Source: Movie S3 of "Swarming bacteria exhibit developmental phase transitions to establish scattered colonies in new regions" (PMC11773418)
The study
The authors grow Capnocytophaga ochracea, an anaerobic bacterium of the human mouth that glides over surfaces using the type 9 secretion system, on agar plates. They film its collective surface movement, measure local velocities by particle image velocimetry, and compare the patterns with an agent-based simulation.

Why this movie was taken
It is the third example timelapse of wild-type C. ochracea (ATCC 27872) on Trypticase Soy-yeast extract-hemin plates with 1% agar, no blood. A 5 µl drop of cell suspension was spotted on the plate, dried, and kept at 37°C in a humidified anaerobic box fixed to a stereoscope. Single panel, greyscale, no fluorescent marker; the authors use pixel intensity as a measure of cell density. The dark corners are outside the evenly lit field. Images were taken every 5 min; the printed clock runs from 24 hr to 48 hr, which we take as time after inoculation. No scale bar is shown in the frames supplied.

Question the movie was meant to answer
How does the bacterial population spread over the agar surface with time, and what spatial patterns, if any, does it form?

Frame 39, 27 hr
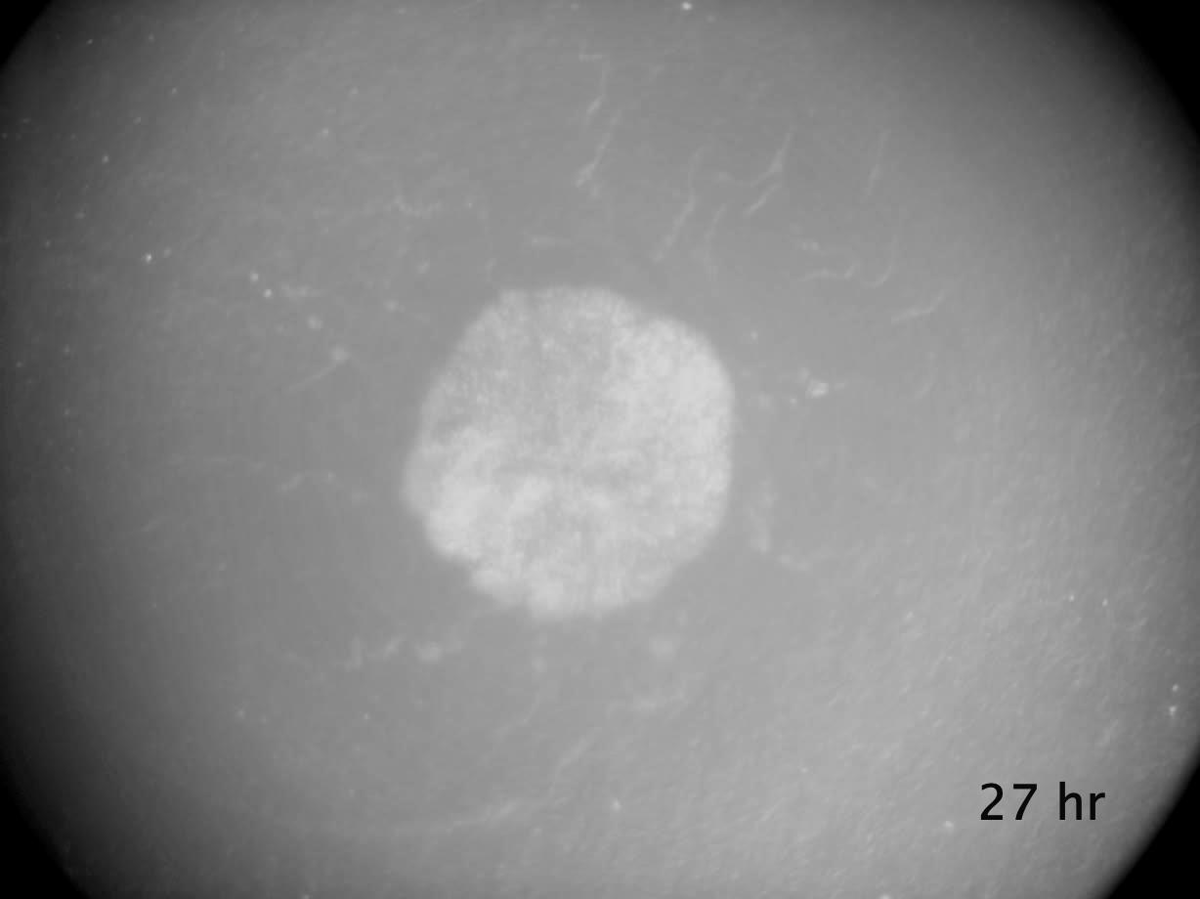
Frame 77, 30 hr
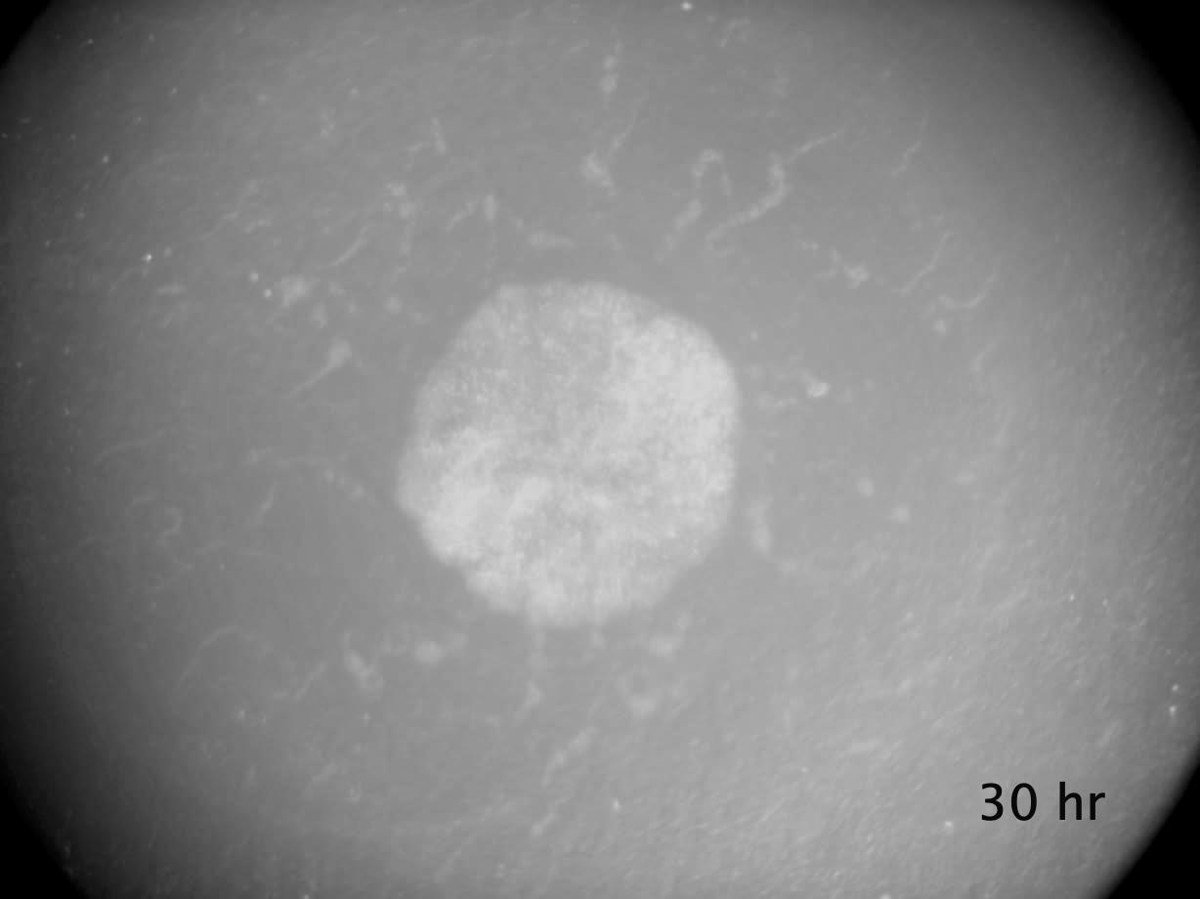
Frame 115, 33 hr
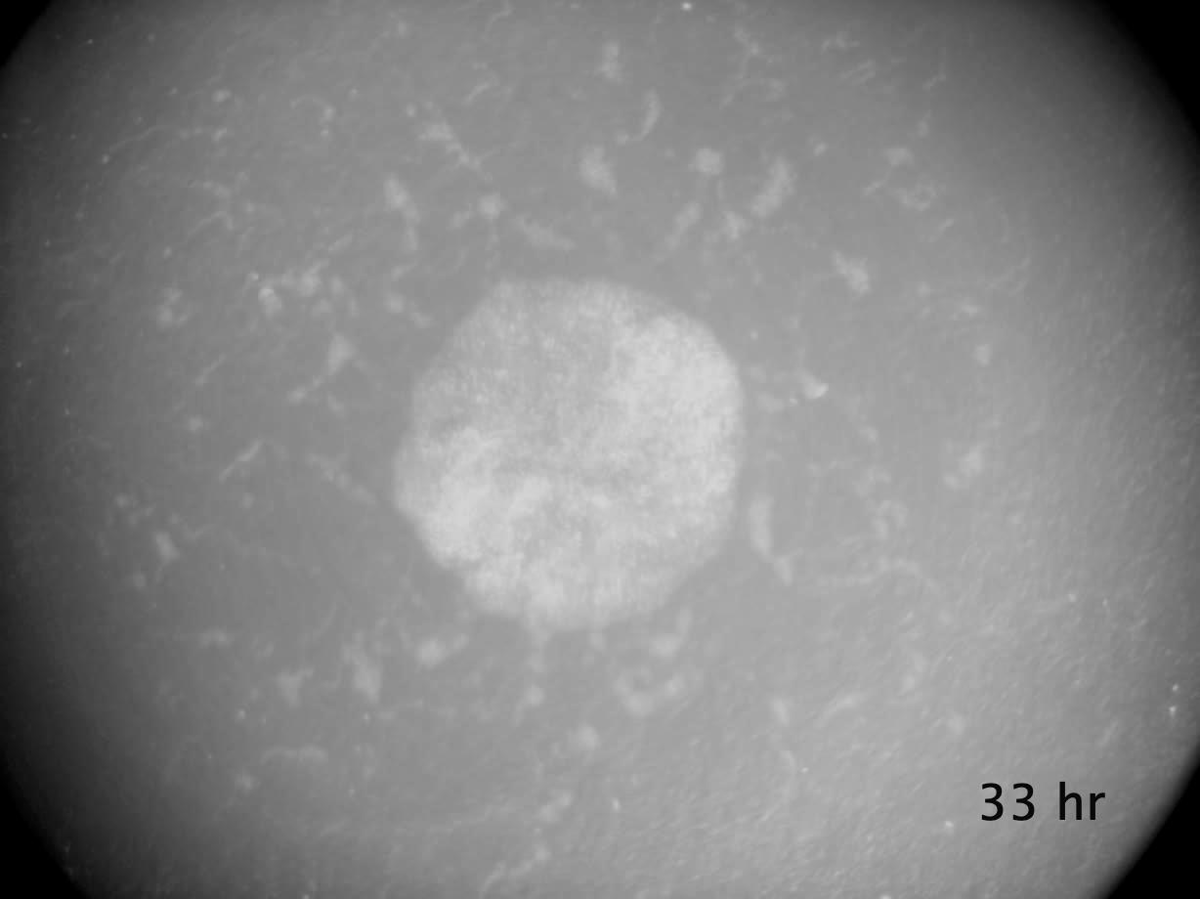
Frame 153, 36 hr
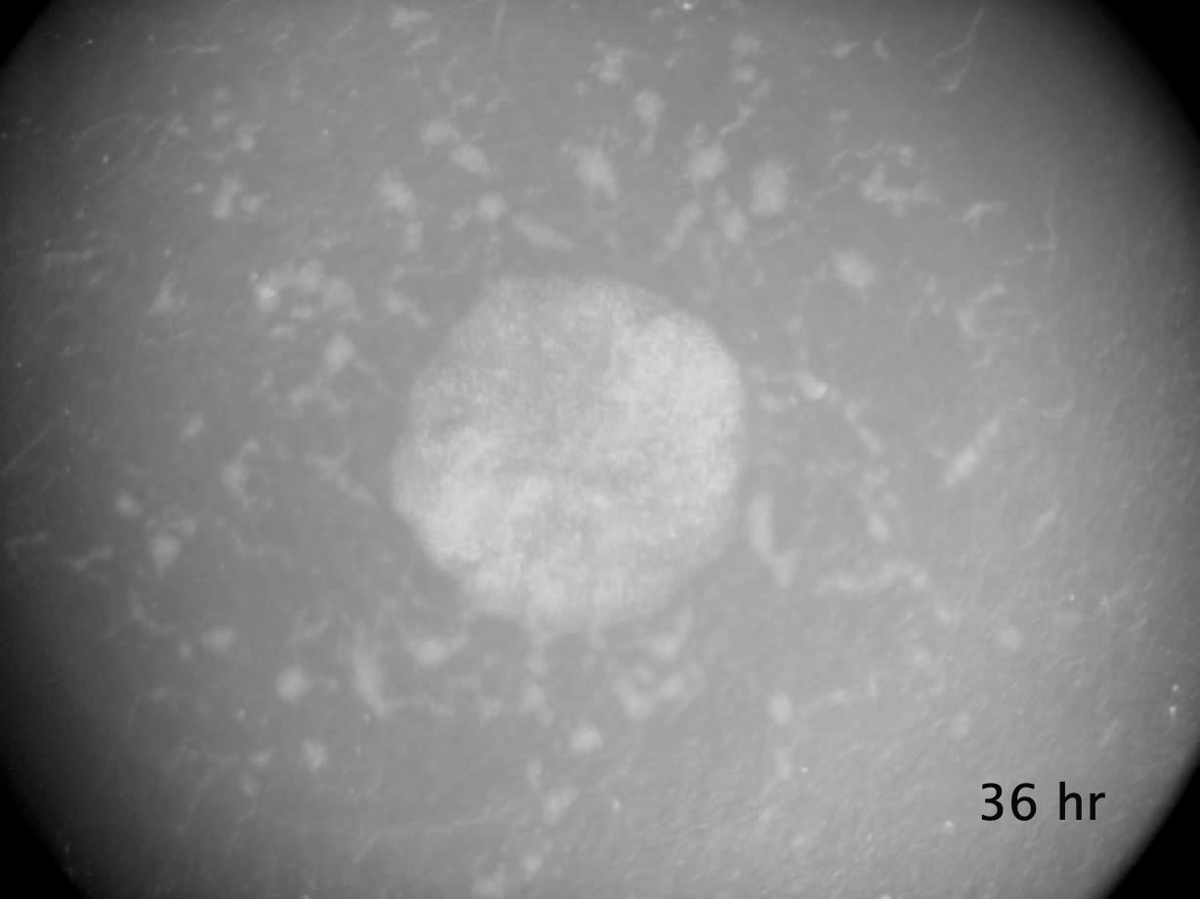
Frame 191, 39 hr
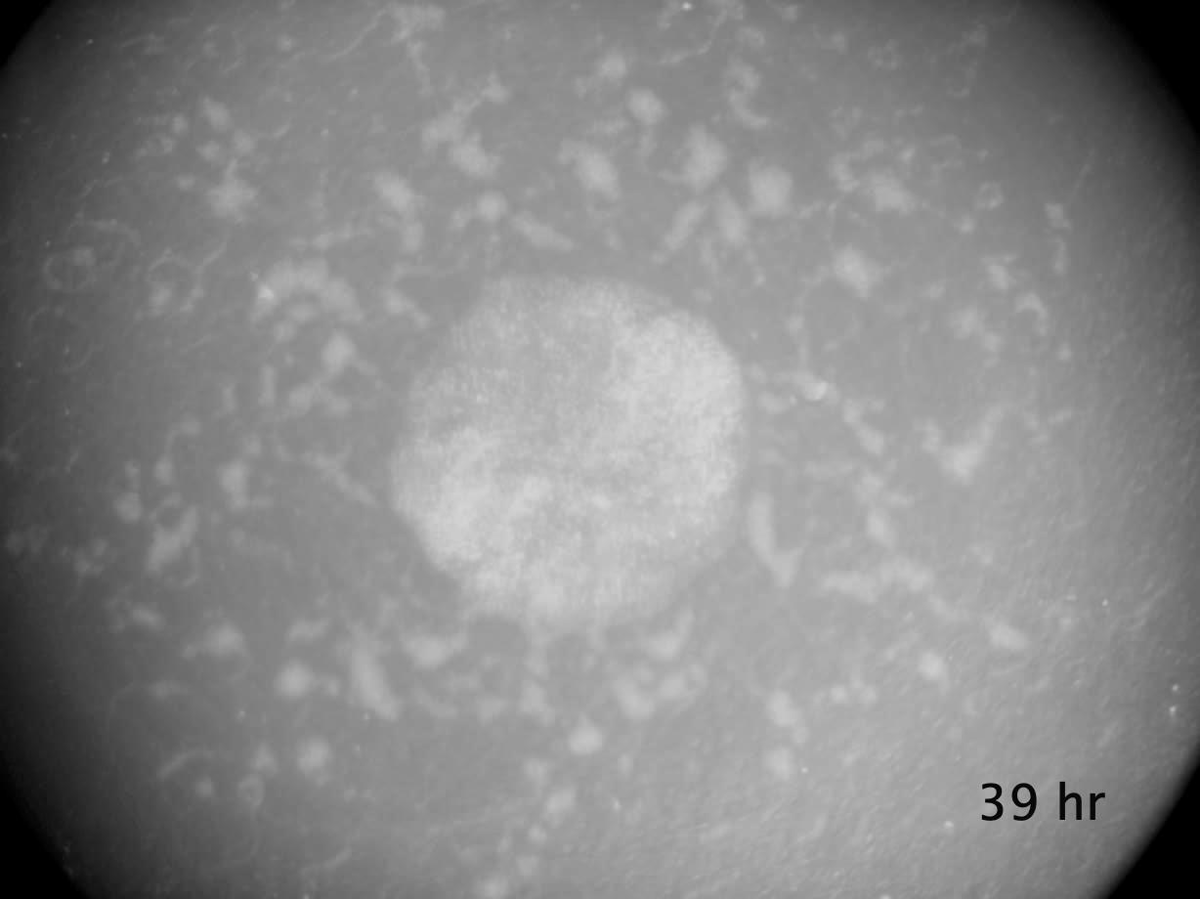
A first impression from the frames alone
Streams condense into fixed aggregates in a sequence that moves outward, although the patch margin almost stalls. Frames: thin mobile streaks come first, then shorter thick clumps, then immobile clumps. Nearer the patch this happens at about 30-36 hr, and farther out at about 39-48 hr. The patch itself widens by only about 10%, and no continuous swarm front links it to the clumps. Inference: the pattern may be a motility-driven phase separation, in which gliding rods align into bands, slow where crowded and jam, with the local density threshold reached later farther out. Division alone does not explain bands that change place. A nutrient or drying gradient could set the same order.

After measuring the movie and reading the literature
Gliding bacteria stop moving in an outward wave
Around a colony of gliding mouth bacteria, moving streams settle into fixed clumps first near the colony and hours later farther out; in all three films the time of stopping follows distance from the colony far more than local crowding, though in this film crowded places do stop two to three hours sooner.

A drop of Capnocytophaga ochracea sits as a round patch while thin moving streams appear on the agar around it. Over a day the streams shorten, thicken and become fixed clumps. The first reader saw this happen nearer the patch first, and that is correct. With a measure of pattern change that ignores brightening, places under 50 px from the margin stop at a median of 30.6 h and those at 250-300 px at 43.5 h. The trend holds in 12 of 12 directions, and in 12 of 12 in each of two other wild-type films. Synthetic movies with simultaneous or density-only stopping show no such trend, and drift and saturation are absent. The patch radius grows about 8.6% and is flat after about 36 h.

The paper already reports this. It says the centre has slowed by 40 h while motility persists at the periphery, and that immobile microcolonies form as others move outward. Its velocity maps, including this film's, show the active ring moving out. Its non-gliding mutant makes no scattered clumps in still images.

The cause is untested: nothing in these films varies nutrients, inoculum or genotype. The proposed density threshold is partly supported. In this film crowded places do stop 2-3 h sooner than sparse ones at the same distance, in 12 of 12 directions, and measurement bias explains only about 0.2 h. In the other two films there is no clear effect at the main threshold, though the method recovered most of a planted 3-h effect; at a stricter threshold crowded places stop 1.7-2.5 h sooner there too, without a matching control. Against a 13-20 h range across distance, crowding looks like a modifier and not the main timer. Brightness at the stop also varies widely, and clumps keep brightening in place afterwards, so much of the thickening follows the stop.

My best reading, at about 60%, is that gliding builds the bands and an outward-moving cue or schedule ends motility, with later growth (inferred) filling in the clumps. Fixed time since arrival fits S1 and S2 moderately and S3 poorly. The stopping front outruns most matched bands, but slow bands are easier to match. Brightness cannot resolve cells, so a cell-scale crowding rule is not excluded.

The nearest paper is the source itself. A related glider forms clumps with a timed stop, and B. subtilis shows a distance-set change in an imposed gradient. What remains new is only the separation of distance from density, in three films of one strain on one agar.

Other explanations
1. Local density threshold or motility-induced phase separation as the main timer (first reader; close to the paper's model; about 20%). For: S3, 12 of 12 sectors, 2-3 h; small effects in S1 and S2 at the strict threshold; bands condense. Against: absent at the main threshold in S1 (6 of 12 sectors negative) and S2 (7 of 12); a density-only synthetic gives partial -0.83 to -0.91 and no distance trend, unlike the real data (-0.43, -0.13, -0.07); brightness at arrest varies widely (CV 0.95-1.15). As a secondary modifier it is likely.

2. Fixed time since local arrival (about 25%; could be the form of the best explanation). For: with the absolute-change measure onset and arrest fronts run at similar speed in S1 (18.3 vs 16.6 px/h) and S2 (20.1 vs 14.8). Against: in S3 onset is about 28 h from 50 to 250 px while arrest runs from 33.5 to 42 h; onset partial only 0.11-0.30. Onset detection is contrast-limited.

3. Diffusive nutrient or waste front from the colony. Untested. For: distance matters most. Against: the fronts do not slow with distance as a simple fixed-source front would; a growing source could still fit.

4. Drying: not testable, no readout.

5. Artefact of vignetting, contrast or drift: rejected.

6. Growth without motility: rejected as sole cause by moving bands and by DeltagldK stills, which show only a spreading rim.

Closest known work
Nearest, opened: PMC11773418 (the source paper). Same films, sequence and outward shift of activity. Left as new: arrest time measured against distance and density separately.

PMC8481357 (opened, passages): Flavobacterium johnsoniae, a T9SS glider, forms microcolonies that move, merge, then stop and disperse after about 15 h. Same: gliding-dependent clumping with a timed stop. Differs: under-oil microdrops, moving clumps, later dispersal; no radial wave in the passages read.

PMC7963483 (opened, passages): Bacillus subtilis swarms turn to biofilm in a band set by distance from a kanamycin disk, through a process like motility-induced phase separation. Differs: flagella, imposed antibiotic gradient.

PMC4723239 (opened, passages): a luxS mutant of the same C. ochracea strain glides like wild type; a weak argument against AI-2, not a test of the stop.

Not opened (abstract openings only): PMC7807042, F. johnsoniae colony spreading and glucose; PMC12919227, nutrient-limited fronts of non-motile cells.

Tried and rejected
Absolute-change arrest time: brighter tiles seemed to stop later because in-place brightening counts as change; replaced by decorrelation. My earlier suggestion that noise might create the S3 density effect: tested, it explains about 0.2 h of 3 h, so withdrawn. Steepest-gradient patch edge gave about +18% from an off-centre origin; replaced by area. S2 clock overlay contaminated rings at 280-360 px; masked afterwards. Vignetting and noise as source of the outward order: rejected. Script of a check failed on syntax and is not used. Block-match speeds near 25-31 px/h are at the search limit and treated as mismatches. Search of a check returned nothing relevant.

